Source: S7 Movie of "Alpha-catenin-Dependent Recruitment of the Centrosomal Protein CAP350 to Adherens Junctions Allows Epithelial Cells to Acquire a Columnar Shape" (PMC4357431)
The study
The authors use MDCKII cells (a canine kidney epithelial line), grown as flat layers or as cysts, and deplete CAP350 with shRNA lentiviruses to test what it does in cell-cell contacts, microtubule organisation and cell shape.

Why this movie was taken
It is the control, with CAP350 not depleted, for cells allowed to polarise for four days after seeding; companion movies show subconfluent cells and CAP350-depleted cells. The methods suggest that the controls were not infected with virus, but this is not stated for this file. The cells carry a tetracycline-inducible Ruby-EB3, a red fluorescent fusion of a protein that binds growing microtubule plus ends, seen as moving spots ("comets"). Expression was induced 12 h before recording. Single greyscale panel showing the Ruby-EB3 signal; one frame every 24 s, from 0 to 288 s (clock in frame). No scale bar is visible.

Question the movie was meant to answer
In control cells left to polarise, where are the EB3 comets, how many are there, how do they move, and can a site they start from be seen?

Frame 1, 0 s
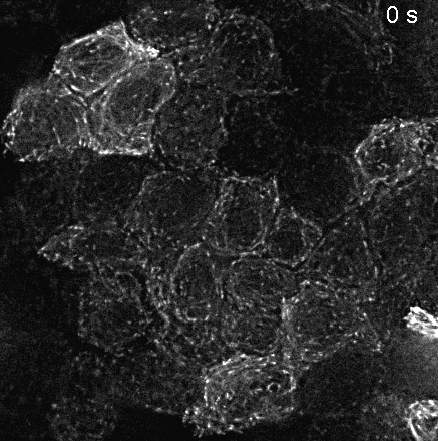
These MDCKII cells form a packed epithelial sheet, and the experiment reads out where their microtubules grow. Ruby-EB3 binds the freshly added tubulin cap at a growing plus end and falls off as that lattice ages, so each short streak marks a microtubule that is probably elongating. In sparse, unpolarised cells, microtubules often radiate from the centrosome. In other work, polarising MDCK cells shift to non-centrosomal arrays, many running along the apico-basal axis with minus ends toward the apex. The study asks whether CAP350 contributes to this organisation, and this control supplies the reference.

At 0 s the cells already look reorganised: most carry many comets scattered through the cytoplasm and concentrated in the periphery, often lying parallel to cell borders, and no cell shows an obvious aster of comets around one focus. Comets also curve around dim oval centres, probably nuclei. A centrosome outside this focal plane could still be missed.

Reporter level differs widely between neighbours, so a dim cell need not have fewer growing ends. In the brightest cells, long continuous filaments suggest that excess EB3 also coats the lattice. Growth direction cannot be read from one still, and 24 s intervals may be too long to follow individual comets.

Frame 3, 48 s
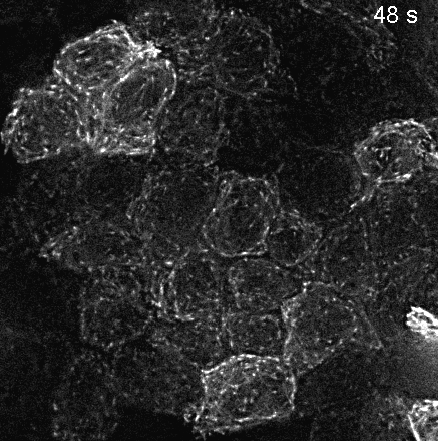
The microtubules keep growing throughout the sheet, and individual plus ends turn over while the overall arrangement holds. Almost no Ruby-EB3 streak can be matched from one 24 s frame to the next, yet the cells stay in place and each keeps many comets, both scattered and lined up along its borders. EB3-tipped ends in other cells advance roughly 0.1–0.3 µm/s, so a comet could cross several micrometres, or stop and lose its cap, between frames. Direction and speed therefore remain unreadable, and slight focus changes may add to the turnover.

The lasting border enrichment suggests that new ends keep growing into the cortical region, probably guided along it by the cell's shape or by cortical attachments. Still no cell shows comets radiating from one focus, which fits dispersed minus ends but does not locate them.

I would soften the earlier lattice-coating remark: in the brightest cluster, several of the filament-like signals give way to separate streaks, although faint long lines persist over one nucleus.

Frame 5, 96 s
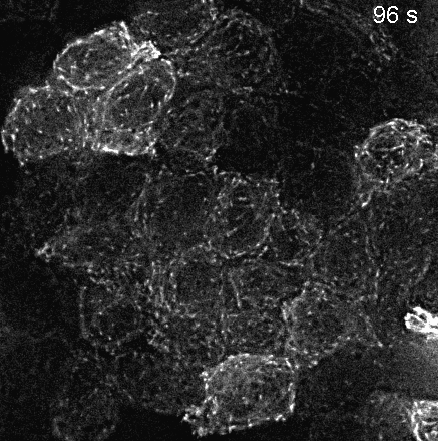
The sheet keeps its microtubule arrangement while most of the growing ends that make it up are replaced. In the bright cluster, the Ruby-EB3 streaks in the cell interiors form a new pattern at each 24 s step, yet the cell margins stay populated. Growth along any one border is uneven: a mid-sheet cell outlined almost continuously at 48 s keeps a continuous rim along its lower side but is broken into separate streaks elsewhere, with more signal in its interior. Individual ends probably reach different stretches of cortex at different times, though a small focus shift could also alter several rims at once.

One structure outlasts this turnover. A straight line along the side of another mid-sheet cell holds the same place at 72 and 96 s. Elsewhere EB3 decorates a growing end for only about 2 s (PMC8606533), so the line is not one comet; a bundle that successive ends follow, or that carries some EB3 along its length, is likelier.

Interior comets are often short or dot-like. Some dots may be ends growing steeply through the focal plane, as expected of apico-basal microtubules, but slower growth also shortens EB3 caps.

No persistent radial focus has appeared, so a start site remains unidentified.

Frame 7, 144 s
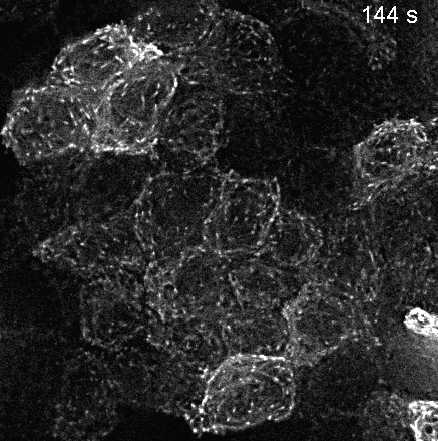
The array is close to a dynamic steady state, with microtubule ends reaching the cortex in fluctuating numbers and no lasting change in layout. The mid-sheet cell whose rim had partly broken up is again outlined by Ruby-EB3 on most sides, so its earlier gap was a fluctuation; its interior also holds more comets than before, so rim and interior need not trade off. Meanwhile the smooth rim of the uppermost cell in the bright cluster broke into separate streaks, and a few longer ones now lie across its interior. Each bright cell keeps roughly the same number of comets throughout these changes, which fits ends being lost about as fast as new ones appear. Cells of different height could still be cut at different levels.

The longer interior streaks show that ends can also grow within the focal plane away from the border, so comet length probably reflects tilt as much as position. In the bright cell at the sheet's lower edge, nested arcs follow the margin, as expected if its shape guides growing ends.

The straight line beside a mid-sheet cell, present since 72 s, still holds its place at 144 s with brighter beads along it, as if successive ends were using one lasting bundle. No cell shows a shared starting point for its comets.

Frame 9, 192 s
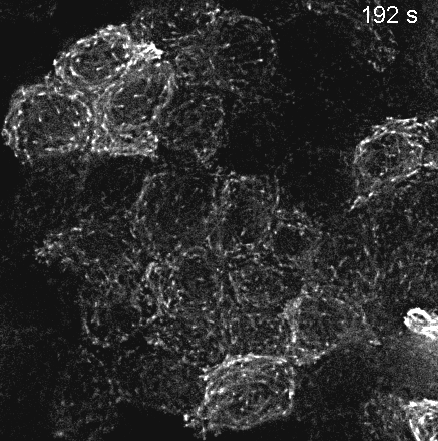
Growing microtubules outline nuclei as well as cell margins, probably because the nucleus leaves plus ends only a narrow cytoplasmic corridor to grow through. In the left cell of the bright cluster, Ruby-EB3 streaks that were scattered at 144 s close into a ring around a darker oval at 168 s, and at 192 s the ring lies inside a separate outer rim. A similar ring showed in this cell at 24 s, so it returns rather than forms for the first time. The uppermost cell shows a similar double outline, and the bright cell at the sheet's right edge gains an inner arc. The few short comets still inside these ovals may be growing in thin cytoplasm above or below the nucleus.

The cells do not all change together: in the neighbouring bright cell the nuclear outline stays much as it was, and the mid-sheet cell's rim has partly fragmented again. Local turnover of ends around each nucleus therefore explains the rings at least as well as a focus shift across the whole sheet, although small changes in the height of single cells cannot be excluded.

No radial start site appears beside these nuclear outlines.

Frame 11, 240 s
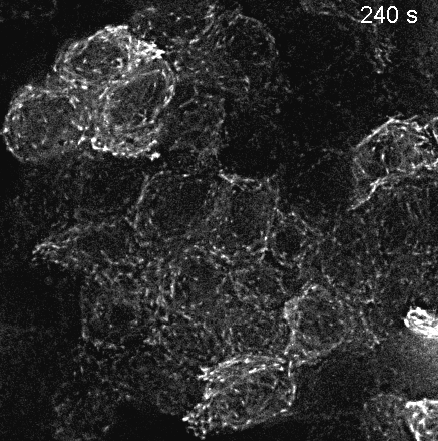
Microtubule ends keep growing along the paths that each cell's shape and nucleus leave open, and those paths refill at different times in neighbouring cells. In the bright cluster, the left cell's inner Ruby-EB3 ring has opened along its lower and right sides, leaving a patchy outer rim and a few interior comets, while the cell to its right shows a sharper nuclear oval edged by long arcs. Opposite changes in adjoining cells fit local turnover, or cells cut at different heights, better than one shared focus shift. The straight line beside a mid-sheet cell, seen since 72 s, is faint at 216 s and no longer distinct at 240 s, so even this track is temporary or has left the focal plane.

Comets also line up with cell shape: they run into the pointed end of the tapered cell at the sheet's left, and lie in parallel tracks along the upper margin of the bright cell at the lower edge. The cortex probably guides ends there, though stills cannot show their direction.

In the uppermost cell, a small curled cluster at the edge of the nuclear oval could be a bent microtubule, overlapping comets or a centrosome. Its open, hooked shape and the lack of comets radiating from it make it no evidence of a start site.

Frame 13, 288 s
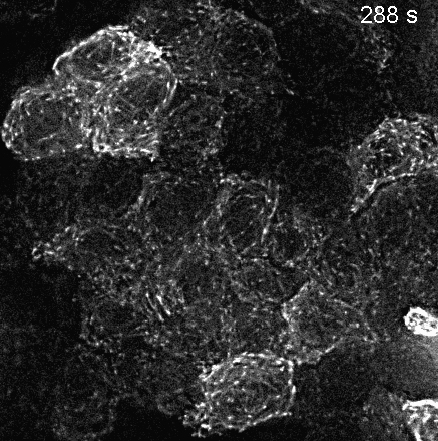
The sheet ends the recording with its microtubule array still in steady turnover: plus ends are replaced within tens of seconds, while the layout set by cortex and nucleus persists. In the left cell of the bright cluster, the Ruby-EB3 ring around the nuclear oval returned at 264 s and had partly broken into scattered streaks by 288 s, with the dark oval still visible. Meanwhile, a mid-sheet cell gained an inner oval and long streaks along one border. Such short-lived, unsynchronised changes fit local fluctuation, though small shifts in cell height could contribute.

At a mid-sheet cell border, a thick streak at 264 s is followed by several long parallel ones at 288 s, probably ends growing in one aligned bundle. Faint straight lines over a nucleus in the cluster again suggest some lattice labelling in bright cells.

The curled cluster in the uppermost cell gave way to separate short streaks at 264 s and is gone at 288 s, so bent or overlapping microtubules now seem likelier than a centrosome, unless it left focus. Across 288 s, this control shows many scattered and peripheral comets and no lasting radial start site, consistent with non-centrosomal organisation; their direction remains unresolved.

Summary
These packed MDCKII cells keep a stable microtubule layout while continually replacing the growing ends that compose it. Ruby-EB3 marks newly added tubulin at plus ends, so changing streaks report ongoing growth. From 0 s, many cells carry comets scattered through the cytoplasm, along their margins and around dim oval centres, probably nuclei. Few streaks can be matched between frames, although cell positions, comet distribution and the number of comets per bright cell hold steady.

Local occupancy fluctuates: one mid-sheet cell's rim is nearly continuous at 48 s, partly broken at 96 s, fuller at 144 s and partly broken again at 192 s. Rings around nuclei come and go out of step between neighbours; the left bright cell shows one at 24 s, 168–192 s and 264 s. Cortex and nucleus probably confine growth to shared corridors, while individual ends turn over. The lack of synchrony argues against one focus shift of the whole sheet, but changes in the height of single cells could explain some of this.

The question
The movie answers this partly. Comets are numerous, scattered through the interior, enriched along many borders and curved around nuclei (0, 144, 240 and 288 s). About 45–80 can be resolved in one plane of each bright cell at any time, with no lasting rise or fall. Reporter level varies too much to compare bright with dim cells, which need not have fewer ends. Comets change within 24 s, and some lie parallel to borders, but speed and direction cannot be measured at this interval. No cell shows a lasting radial start site; the curled cluster at 240 s was gone by 288 s. In the companion control of subconfluent cells, bright foci beside or over nuclei, some with comets around them, last the full 288 s at the same frame interval, so such foci can be detected this way. Their absence here is consistent with non-centrosomal organisation. One plane cannot exclude a centrosome elsewhere, and in other work the apico-basal microtubules of MDCK cells still start at the centrosome before most become anchored near apical junctions (PMC5356440). Comparison with the depleted post-confluent cells, where some nuclei keep a lasting focus beside them, is needed for CAP350's role.

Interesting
1. Pointed cell corners stay rich in comets: the uppermost bright cell's projection, the tapered cell's tip and the lower bright cell's corner keep signal from 0 to 288 s. Plus ends may be funnelled or captured there, though thickness or folded membrane could also brighten them. The pattern is clear; the cause is uncertain. Imaging every 1–2 s in z-stacks with a membrane marker would test this.

2. A straight line beside a mid-sheet cell keeps its place from 72 to 192 s, fades at 216 s and is lost at 240 s. This is far longer than EB3 stays on one growing end, so microtubules may be reusing a bundle as a track, or the bundle may bind EB3 along its length. The persistence is clear; its cause is not. Faster imaging with a tubulin label and acetylated-tubulin staining could separate the two.

3. Small dark-centred rings come and go in the lower bright cell: inside it at 0 and 264 s, and in its corner projection at 72 and 120 s. They could be microtubules curling around vacuoles, EB3 on bent lattice, or small membrane protrusions seen in section. Confidence is low; endosome or membrane markers and lower reporter expression would help.

